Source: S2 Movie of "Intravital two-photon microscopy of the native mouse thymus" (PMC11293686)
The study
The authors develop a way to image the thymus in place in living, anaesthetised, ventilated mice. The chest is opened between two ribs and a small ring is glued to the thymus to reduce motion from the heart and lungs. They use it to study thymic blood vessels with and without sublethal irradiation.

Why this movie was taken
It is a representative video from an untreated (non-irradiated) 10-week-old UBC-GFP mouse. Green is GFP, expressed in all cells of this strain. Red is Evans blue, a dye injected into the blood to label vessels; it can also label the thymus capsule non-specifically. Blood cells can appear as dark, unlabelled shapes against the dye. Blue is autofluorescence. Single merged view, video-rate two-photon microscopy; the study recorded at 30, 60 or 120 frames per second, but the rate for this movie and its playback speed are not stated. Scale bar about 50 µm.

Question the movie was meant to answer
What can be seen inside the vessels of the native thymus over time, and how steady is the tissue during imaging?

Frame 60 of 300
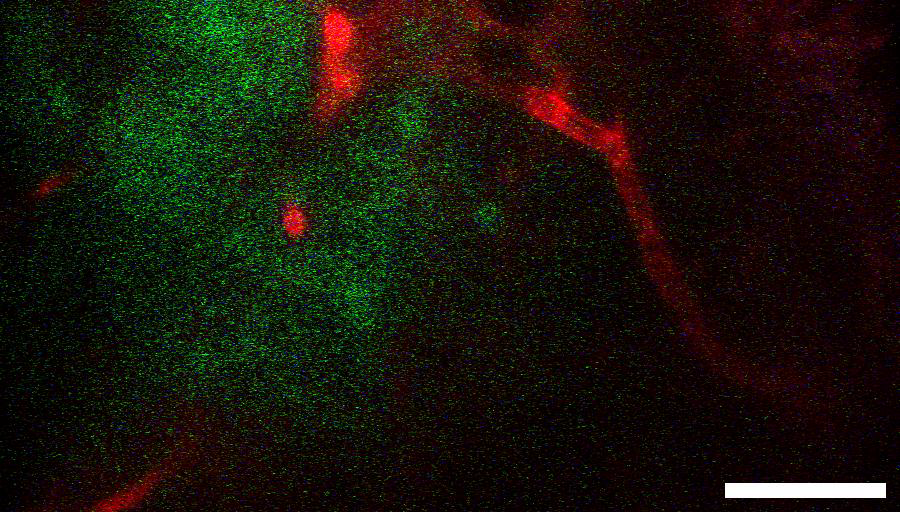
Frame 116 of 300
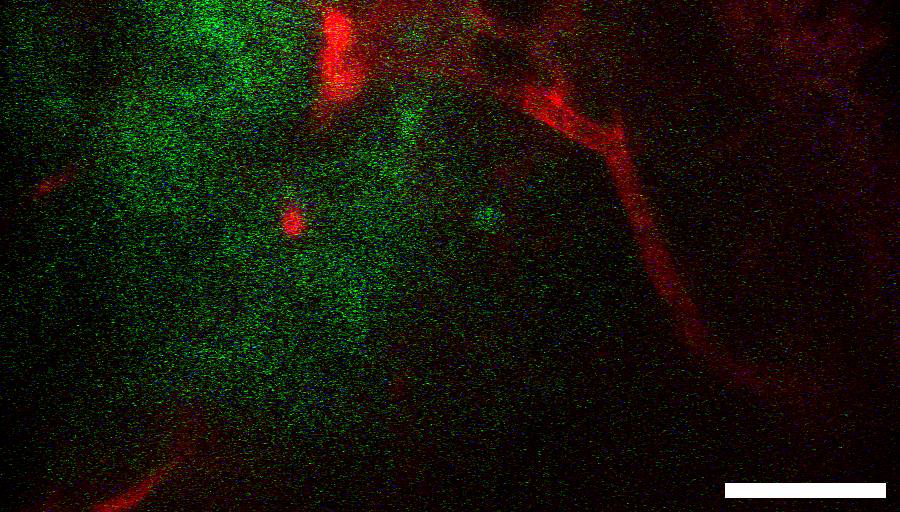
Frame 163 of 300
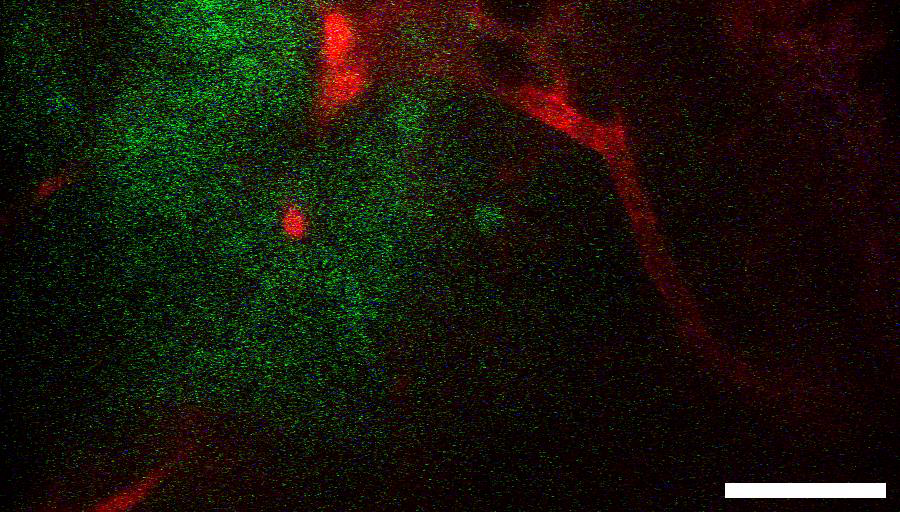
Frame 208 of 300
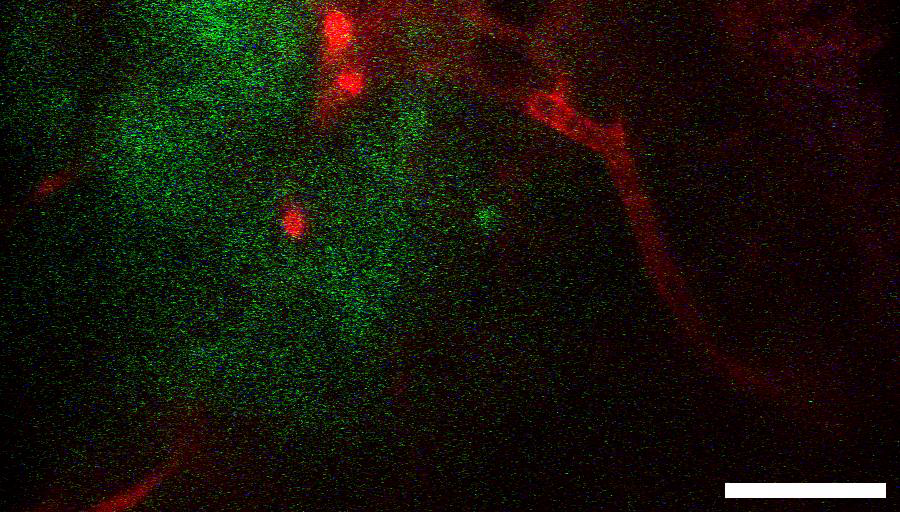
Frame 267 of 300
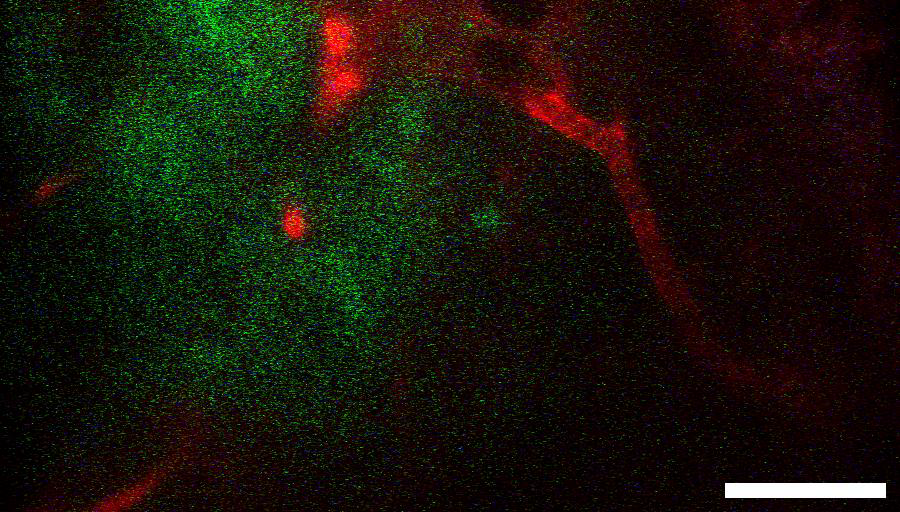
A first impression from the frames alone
The GFP-positive cell may have been held at the waist well before it visibly crossed the column. The notes start the passage at about frame 195. In the kymograph, a faint olive, dye-reduced band already sits at nearly the same position from about frame 120. It barely advances for some 70 frames, then runs into the diagonal GFP and dye-poor track after about frame 195. This would be a hold-and-release event rather than steady slow transit. Inference: a leukocyte adhering to the wall, or squeezing through a narrow bend, and then being freed. Brief leukocyte arrest in small vessels is known elsewhere. The early band is weak, so continuity with the later cell is not certain.

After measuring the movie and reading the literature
A cell lingers while blood flows past it
In one vessel of a living mouse thymus, one green cell crept to a bend and stayed almost still while blood kept streaming past it, then moved off about seven times faster with a dark, dye-free stretch behind it.

Three tests cannot be run here: a leukocyte label, adhesion blockade and a fast z-stack. Identity and cause are therefore inference, from one cell in one vessel of one mouse.

The first reader suspected that a GFP+ cell was held at the waist of a dyed vessel before crossing. The pixels support this, with corrected timing and place. After alignment on a separate red landmark, one compact green spot appears in the column in 19 of 19 ten-frame bins from 61 to 250. It creeps from the lower right lobe, sits near (331,76) at about 135-192, just below the narrowest point, then climbs the stem. Speed along the stem rises from 0.16+/-0.06 to 1.21+/-0.10 px per frame. Shuffled, displaced and quiet-phase tests support a real object; dark gaps elsewhere carry no extra green. Of three vessel segments scanned, only this one shows such a track.

Was the vessel blocked? A further test says no. In the stem above the cell, streaks ran upward at 6.5 px per frame during the creep and 9.5 during the strict hold, above the shuffled control. The hold-period correlation is modest, 0.28, and barely beats the control in its first half. The dye was slightly reduced at the resting site. A cell at the wall or lumen edge fits best; adhesion is one cause, a slow eddy at the bend or partial squeeze another.

On release the spot brightens and a dye void follows, 18-20 px behind at most; the lag is smaller early and shrinks to 2 px near the image edge. Red cells queued behind a slower white cell would fit, but neither is labelled. Local flow drops to 1.5-2 px per frame and stays slow after the cell leaves. A distant vessel also slows, by about 1.8-fold. I therefore do not claim that the cell slowed the flow; a wider flow change could even have accompanied the release.

The change of brightness and width at release leaves room for depth movement or a second cell, though amplitude held at 10-13 through frames 70-192. At an assumed 30 frames per second the stay was about 4 s and the strict hold 2 s.

The source paper follows only dark red cells; its Fig 2B shows still GFP+ spots at a vessel. The nearest opened paper shows labelled leukocytes stalling in brain capillaries. Eight literature searches found no live thymic example. The new part is the organ only, and no other movie could serve as a repeat.

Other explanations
1. Mechanical delay without adhesion: squeezing at the neck, or a slow eddy or pocket at the bend (20%). For: site is a bend just below a neck; flow falls at release. Against a full jam: streaks pass in both creep and hold phases and dye is only slightly reduced (171 against 184-187 grey). An eddy is not excluded.
2. Movement in depth makes steady transit look like a pause (12%). For: GFP amplitude 10 to 28 and changing width at release. Against: at release speed the cell would cross about 20 um in depth during the hold and should vanish, yet amplitude stays 10-13 from 70 to 192. Slower oblique travel is not excluded.
3. Two cells in succession (8%). For: amplitude and width change at the join; bins 131-180 are weak (8.5-12). Against: no empty bin in 19, positions join.
4. Cell outside the vessel entering it (5%). For: early GFP displaces little dye. Against: seconds are too short for wall crossing (established knowledge), and it follows the column.
5. Haze, drift or crosstalk (under 3%). Against: displaced masks, quiet-phase frames; dark gaps carry no extra green (29.9 and 33.1) while the rest site has 45.9 against 36 before and after.

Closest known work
Nearest opened: PMC11537984 (passages), two-photon stalls of labelled neutrophils and monocytes in mouse brain capillaries, with stall durations. Same: single leukocytes held in small vessels against dyed plasma. Differs: brain, Alzheimer model, true flow blocks, lineage labels.
PMC8962364 (passages opened): attributes transient brain capillary stalls to leukocyte plugging and adhesion. Other organ; pericyte loss.
PMC12340613 (one passage opened): most brain capillary stalls are brief. Flow and oxygen, not cells in thymus.
PMC6126919 (passages opened): describes rolling, arrest and crawling, and integrin-dependent homing to thymus; in the passages read, its data are yolk-sac flow and flow chambers, not live thymic vessels.
PMC2270677 (search abstract only): adhesion molecules for thymus homing.
What is left as new: only the place, a live native thymus vessel, in one event. Searches 22, 27 and 36 returned no other native thymus imaging.

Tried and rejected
Crosstalk, drift, breathing phase, displaced masks, time-shuffle, spliced frames and bleaching were rejected as causes. Rejected claims: that the cell plugged the vessel while held (streaks continue); that the cell caused the later slowing (distant vessel slows, flow does not recover); that the cell turns a proven hairpin (right-lobe streaks poor). Failed or unused: checks registration errors; a check streak scan hit its -12 limit at 120-195 and gave +0.75 in the upper lobe; a check gave inconsistent values at 126-200 (-2.0, -14.25, -10.5), replaced by; a check path was speed-limited and cut the corner at 170-198, replaced by free fits.

